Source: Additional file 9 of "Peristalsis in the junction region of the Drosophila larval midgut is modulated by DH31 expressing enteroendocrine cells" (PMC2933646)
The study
The authors examine enteroendocrine cells at the junction between the anterior midgut and the acidic region of the Drosophila larval midgut. Some of these cells make the peptide hormone DH31. The authors ablate or activate them, or use a mutant of the Dh31 gene, and film gut movements.

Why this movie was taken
It is the mutant case, to compare with a wild-type gut and a gut with the cells ablated. The larva is homozygous for Dh31KG09001, a strong hypomorphic allele (P-element insertion in the second intron). The gut was dissected in S2 cell medium and mounted under a coverslip raised on clay feet to prevent compression. Single greyscale view, 20x dry objective, CCD camera; no fluorescent marker is shown. Remains of muscular tethers on the gut surface mark the junction region. Images were taken at 2 per second for 60 s; the movie plays at 4 images per second and repeats the same sequence three times. No clock or scale bar.

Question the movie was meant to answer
What contractions or other movements, if any, occur in the junction region of a Dh31 mutant midgut?

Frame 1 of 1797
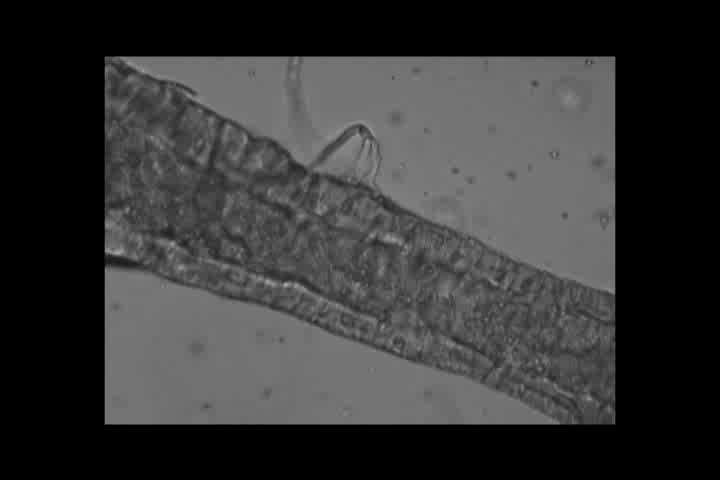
The midgut is a muscle-wrapped epithelial tube, and here it lies open and fairly evenly distended. Large absorptive cells form most of its single-layered epithelium, seen edge-on as a cellular band along both flanks of a darker, granular lumen. Outside them, thin circular muscles can narrow the tube and longitudinal muscles can shorten it, though individual fibres are not resolved. The frayed strand arching off the surface is probably a remnant of the muscular tethers, which places this stretch at the junction between the anterior midgut and the acidic region.

In the normal gut, scattered enteroendocrine cells at this junction make DH31. In other insects, DH31-family peptides stimulate gut muscle, so local release could plausibly drive contractions that mix or gate food before it enters the acid zone. This larva makes little DH31, but its endocrine cells should still be present, so the mutant tests the need for the peptide itself rather than for the cells.

The wall shows no tight constriction. It bulges slightly beside the tether's base and dips where the tether attaches, and the tube tapers gradually away from its wider end. That dip could be low muscle tone, local anchorage or fixed anatomy; one frame cannot say whether the muscle is quiet or between contractions.

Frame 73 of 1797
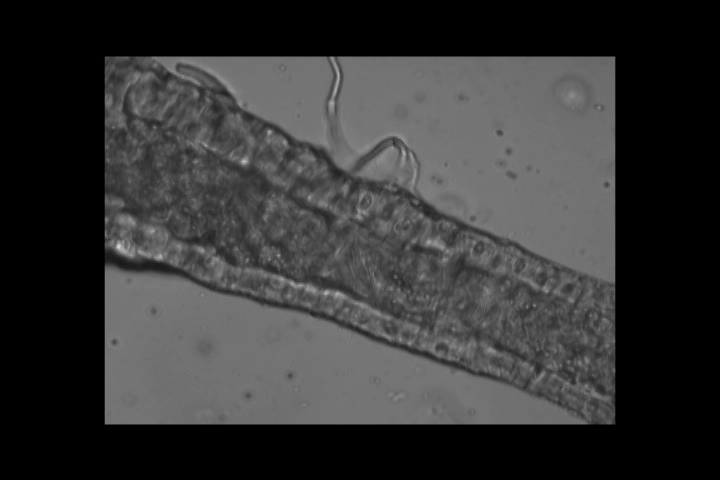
The mutant gut is being carried toward its narrower end without squeezing at the junction. Over about 6 s at the stated two images per second, the tether, both walls and the granular luminal contents advance together by about a quarter of the tube's width, and the gut also shifts sideways by a little under a tenth of its width, toward the tether-bearing flank. The pace briefly quickens in the last second or two, and both flanks take part equally. The tube's width beside the tether holds to within 1 to 2%, and so does the spacing of nuclei along each flank. A circular-muscle contraction would pinch the wall, and local longitudinal shortening would bring those landmarks closer; neither is apparent.

A few specks stay exactly put, but they may lie on the glass or optics. Many suspended particles are travelling too, so a slow current or settling of the preparation could carry the gut, as could muscle pulling elsewhere along it. A focus change accompanies the slide, making the rounded, probably nuclear, profiles in the epithelium clearer and accounting for most apparent changes in wall thickness. The dip at the tether persists, which favours anchorage or fixed anatomy over a passing contraction.

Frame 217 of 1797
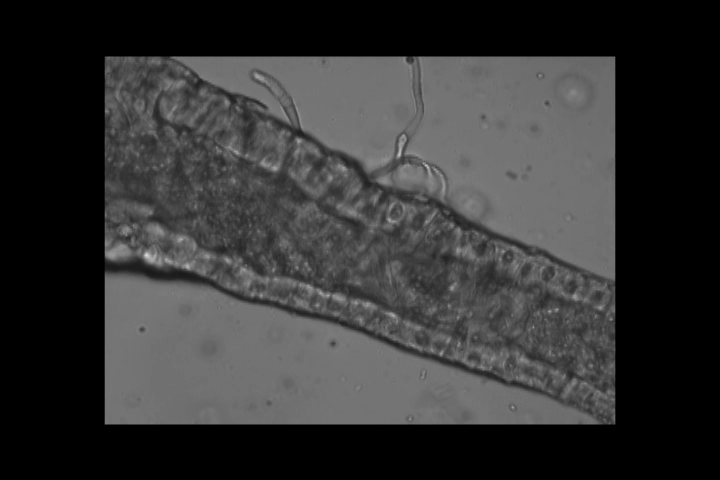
The junction of the mutant gut stays slack while the whole stretch keeps sliding toward the narrower end, now much more slowly. Over about 12 s it moves roughly a fifth of its own width; the pace falls to about a third of the earlier one within the first few seconds and is then nearly even, with no back-and-forth stroke. Epithelial nuclei, the folded wall at the wider end and the notch on the far flank all shift by nearly the same amount, so longitudinal muscle is not measurably shortening this stretch. The tube's width holds too, so circular muscle is not pinching it, and the contents show no clear travel relative to the wall. The dip beside the tether moves with the tissue, supporting fixed anatomy.

The free tether remnants swing farther than the wall, and one near the wider end lifts off the surface. Slow rolling of the gut or flow in the medium could do this. A fading drift without deformation suggests passive movement, although a pull from muscle outside the field remains possible. Weak local contraction fits a lack of DH31, but this movie alone cannot establish the cause.

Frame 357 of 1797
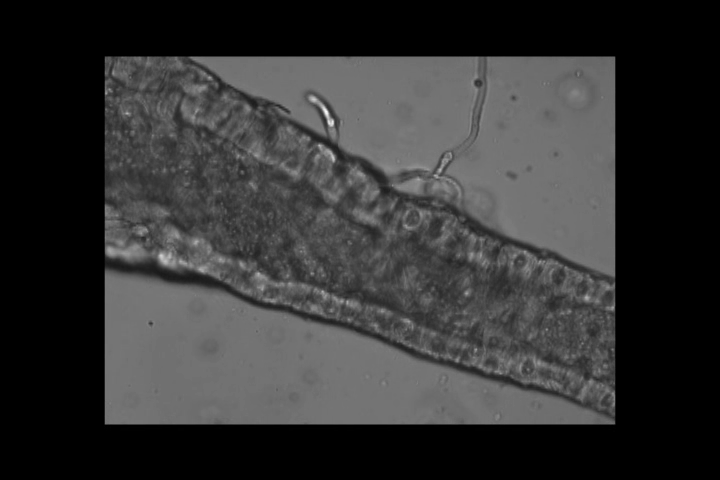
The mutant junction still does not pinch, but the tissue is no longer moving as one block. Over another 12 s or so the slide continues without reversing, though more slowly, carrying the junction only about a tenth of its width. The flank bearing the tethers now moves unevenly. Epithelium at the wider end travels farther than nuclei near the tether, and those travel farther than nuclei toward the narrow end, so this flank closes up by about 3% overall. Most of that lies in the epithelium just past the tether toward the narrow end, which shortens by 6 to 7%, while the cells directly under the arched tether keep their spacing. Opposite-flank nuclei move more uniformly.

Longitudinal muscle slowly shortening on one side could do it, as could passive compression, bending or rolling. Rolling or a current probably moves the tether remnants, because the shorter one's base shifts along the wall much faster than neighbouring cells do and the free strand turns.

Circular muscle gives no sign of a contraction, since the tube's width holds. Over this half-minute of tissue time, at the stated imaging rate, the junction shows slow drift and a late, one-sided distortion rather than a contraction cycle.

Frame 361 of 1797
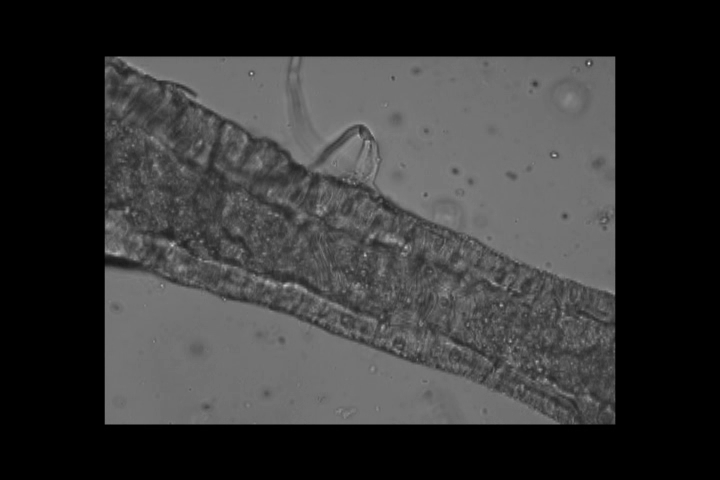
The mutant junction probably did nothing new here. The gut, tethers, floating particles and focal plane all jump together within a few frames, far faster than the earlier slide. The gut returns to the arrangement of the opening view, with one tether arched beside the bulge and dip and the nuclei indistinct again. This is most likely the recording restarting, not a sudden recoil by muscle.

The pass that just ended holds only 60 different images, each held for about six frames. At the stated two images per second it covers about 30 s of gut activity; it would span a full minute only if every second image had been left out.

The jump therefore compares the end of the pass with its start. The tube has the same width within about 2% at both points, so circular muscle left no lasting constriction, and the intervening notes found no passing one. The junction mainly drifted, with slight distortion. Its quiet fits DH31 helping to drive contractions there, but testing that requires the wild-type comparison.

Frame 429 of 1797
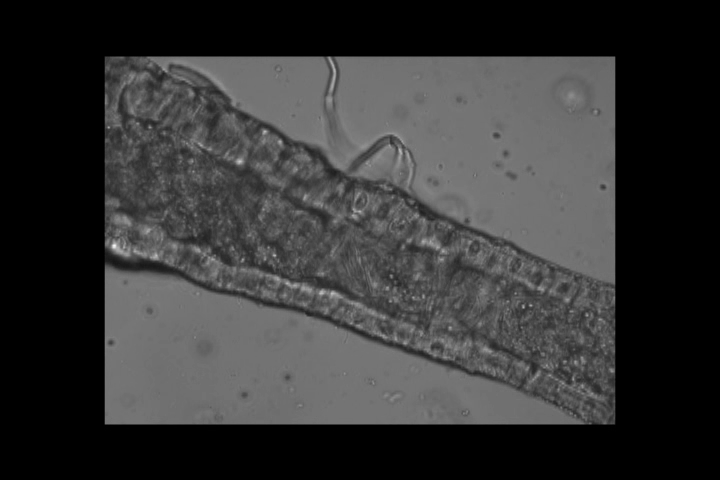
The mutant junction is repeating the passive-looking slide described at the start. The tether, both walls and the granular contents move together toward the narrower end by roughly a quarter of the gut's width, without reversal and with the same slight quickening near the end. The nuclei beside the tether become distinct again as focus shifts, in the same order as before. This confirms that the recording restarted, so the second slide is the same event and not evidence of a slow rhythm. At two images per second this stretch covers about 6 s.

Circular muscle still makes no pinch: the width across the dip holds as the tissue travels. The notch on the opposite flank keeps pace with the tether, so longitudinal muscle is not clearly shortening this stretch. At the wider end a tether remnant lifts away from the wall, probably through slow rolling or flow. Luminal granules travel with the epithelium, so the junction is not visibly propelling or mixing its contents.

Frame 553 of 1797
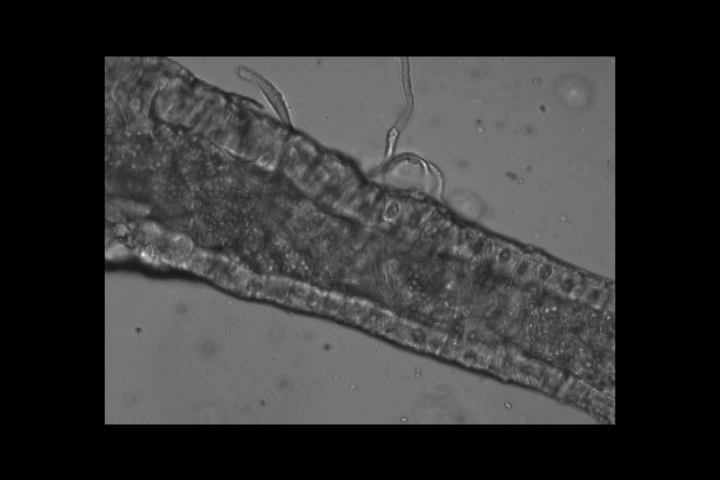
The mutant junction remains without a squeeze while its passive-looking slide loses speed. Nuclei by the tether and the opposite notch advance about a fifth of the gut's width over roughly 10 s. Most of the slowing comes early: within about 3 s the pace falls to around a third, then fades only gently. Particles suspended in the medium slow over the pass as well. That course fits a preparation settling or a current dying away better than a contraction-relaxation cycle, though a relaxing pull from outside the field is possible.

Circular muscle shows no pinch, as the width across the dip is essentially unchanged. Nuclei on the tether-bearing flank draw together by only about 0.2%, which is within measurement error, so they give no evidence for longitudinal shortening. The arched tether flattens and the remnant at the wider end outpaces neighbouring epithelium, probably because the gut is rolling slightly or fluid is moving the loose strands. Luminal granules travel nearly with the wall, with no sign of propulsion or mixing.

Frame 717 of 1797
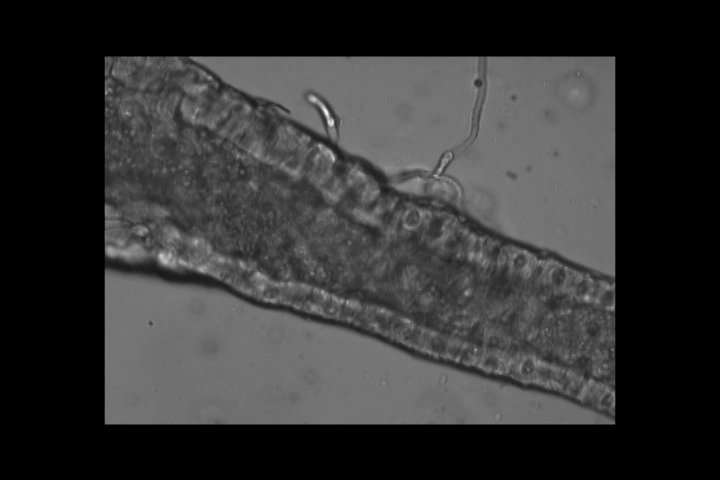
The mutant junction ends this pass still relaxed across its width, while its tether-bearing flank shortens slightly along its length. Over roughly 13 s, epithelium at the wider end of that flank advances farther than the nucleus beside the tether, and nuclei toward the narrow end lag behind both. The landmarks close up by about 3%, far more clearly than in the previous interval. The closing comes mostly in the second half of this stretch and is concentrated just past the tether toward the narrow end, where the outer edge becomes slightly bumpy. Opposite-flank nuclei advance almost equally, so the whole tube is not shortening evenly.

Slow one-sided shortening by longitudinal muscle could do this, and its local character keeps that possible; bending, rolling or passive compression explains it about as well. The shorter tether's base moves well ahead of the neighbouring cells and its free end turns, while nuclei sharpen and luminal granules blur as different depths come into focus. The slide fades without reversing, and circular muscle makes no pinch. This matches the end of the first pass, so it is the same event replayed, not independent confirmation.

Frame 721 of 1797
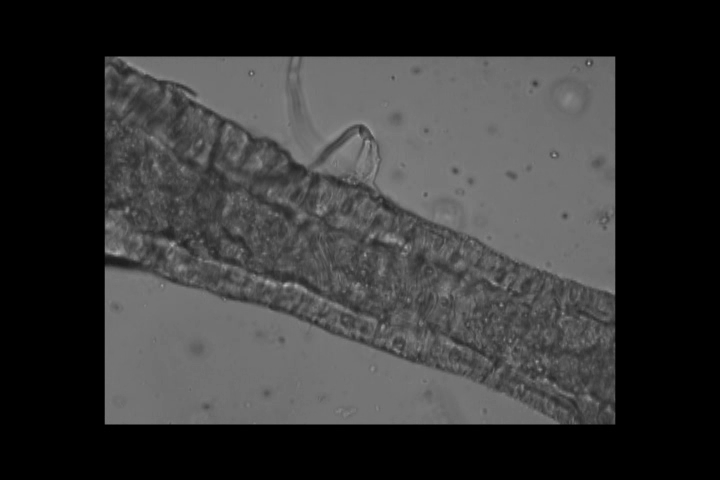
The mutant gut almost certainly did not contract here: the recording has restarted. Within a few frames, tissue, tethers and particles in the medium all jump, and the gut regains its opening arrangement, with the long tether remnant arched over the dip. A recoil by muscle would not also rearrange the surrounding particles or reset the focal plane.

This second restart comes as long after the first as the first came after the opening. At that spacing the file holds about five passes rather than three, each of about 30 s at the stated two images per second.

Start and end again compare directly: the junction has shifted by a little over half its width, yet its diameter at the dip is nearly unchanged, so circular muscle leaves no lasting narrowing. Fine curved lines crossing the tube are clear in this focus and may be circular fibres or surface folds, qualifying my remark that no fibres are resolved. A drifting, unpinched junction remains consistent with reduced DH31, but the replay adds no independent evidence.

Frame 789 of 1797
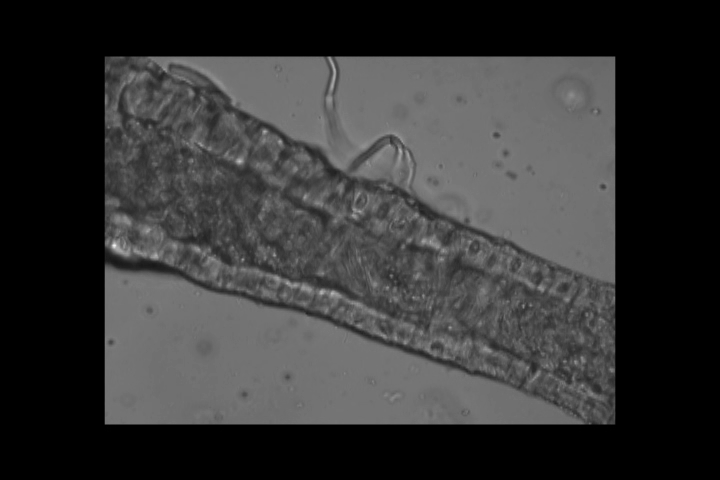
The mutant junction is being carried passively, and movement of the surrounding fluid now looks like a likely carrier. This is the third showing of the opening slide: tether base, epithelial nuclei and opposite notch again advance about a quarter of the gut's width together, without reversal. Many free particles beside both flanks also move forward, at differing speeds, some of them faster than the gut, as suspended material would in a slow current. They do not follow the gut exactly: most angle more steeply toward the tether-bearing side, especially beyond that flank. Movement of the preparation could therefore contribute too.

The gut shares part of that sideways motion, shifting toward its tether-bearing flank by a little under a tenth of its width, so its drift is oblique rather than along its axis.

Circular muscle makes no pinch across the dip, and luminal granules follow the wall without clear propulsion or mixing. The tether loop flattens slightly, probably trailing passively. The replay still offers no independent test of DH31's role.

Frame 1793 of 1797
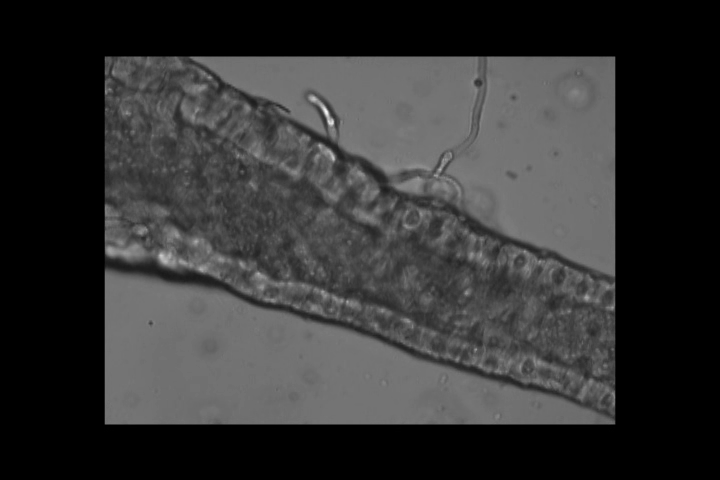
The mutant junction finishes without a squeeze, having drifted and bent slightly but not visibly contracted across its width. The gut's width across the dip is within about 1% of what it was earlier in the pass, so circular muscle has not narrowed the tube. Epithelium on the tether-bearing flank again advances most at the wider end, less beside the tether and least toward the narrow end, shortening that flank by about 3%. The opposite flank lengthens by about 2%, and the loose tethers swing much farther than the wall. One side shortening while the other lengthens points to bending or rolling, and argues against longitudinal muscle shortening the whole tube; slow muscle tone confined to one side remains possible.

This frame matches the end of earlier passes, and the file length fits five replays. The evidence is therefore about half a minute, at the stated imaging rate, from one gut.

Absent contraction could follow from losing DH31 drive to the muscle at this junction, with the endocrine cells presumably still present. Other dissected larval guts with this allele do show strong contraction waves (PMC11584180), so the mutant's gut muscle can work without normal DH31. Dissection damage or a quiet spell could look the same as lost drive, so the wild-type comparison must decide.

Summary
The larval midgut is an epithelial tube wrapped in muscle: circular fibres narrow it and longitudinal fibres shorten it. Enteroendocrine cells at this junction normally make DH31. Later work on larvae proposes that this DH31 acts on nearby muscle to close a valve-like bend here, holding harmful bacteria in the anterior midgut (PMC11584180). In this mutant the cells are probably present but make little peptide.

The file shows one sequence about five times. Each pass holds 60 different images, about 30 s at the stated two per second; it would be a full 60 s only if every second image was dropped. In it, the junction drifted toward the tube's narrower end and slightly toward its tether-bearing flank. It moved about a quarter of its width in the first 6 s, quickening briefly near the end of that time, then slowed to about a third of the early pace. It had moved just under half its width by 16 s and nearly 60% by the end, without reversing. Its diameter beside the tether held to within about 2%. Late in the pass the tether-bearing flank shortened by about 3%, while the opposite flank lengthened by about 2% over the whole pass; the loose tethers swung and turned. Suspended particles drifted forward too and slowed over the same period. Drift of the preparation, fluid flow and rolling or bending explain most of this. Luminal granules followed the wall without clear propulsion or mixing.

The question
I saw no contraction of the junction in this Dh31 mutant gut: no pinch, no travelling constriction and no contraction–relaxation cycle. The movements were slow drift, probable rolling or bending, and a slight one-sided shortening that could be weak longitudinal muscle tone. Frames 1 and 357 compare the start and end of the sequence; frames 73 and 217 lie between, frames 429, 553 and 717 show later phases in the replay, and 721 and 1793 are also replays. The paper's wild-type movie looks very different: that junction lurches repeatedly, at times by about a third of its width between images. The junction with its DH31 cells ablated mostly slides and turns slowly, more like this one.

The movie answers the descriptive question fairly clearly for this half-minute, though drift and focus changes could hide very small contractions. It only partly addresses DH31's role. One gut cannot exclude dissection damage or a quiet spell, and strong contraction waves have been filmed in other dissected larval guts with this allele (PMC11584180), so DH31 is not needed for gut contraction in general. Repeated guts of each genotype and a rescue are needed to show a loss specific to the junction.

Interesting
First, fine curved lines cross the tube near the junction (frames 429 and 721). They could be slack circular fibres, which would mean the muscle is present but not driven, or just surface folds. I have low to moderate confidence. Phalloidin staining would identify them, and adding DH31 peptide would test whether the muscle responds.

Second, the late shortening is local. It lies mostly in the tether-bearing flank just past the tether toward the narrow end, where nuclei close up by 6 to 7% over somewhat less than one gut width, while cells under the arched tether keep their spacing (frames 217 and 357). Longitudinal muscle there might keep some DH31-independent tone, but bending, rolling or passive compression is at least as likely, so confidence in a muscle cause is low. Filming a muscle calcium reporter with focal stacks, with and without calcium-free medium, would separate these.

Third, epithelium on the tether-bearing flank looks taller toward the wider end than toward the narrow end, and taller than the opposite wall (frames 357 and 1793). This could mark a regional change in cell type or an uneven wall. The difference is visible, but oblique sectioning could create it. Confocal cross-sections with membrane and regional markers, in mutant and wild type, would tell.

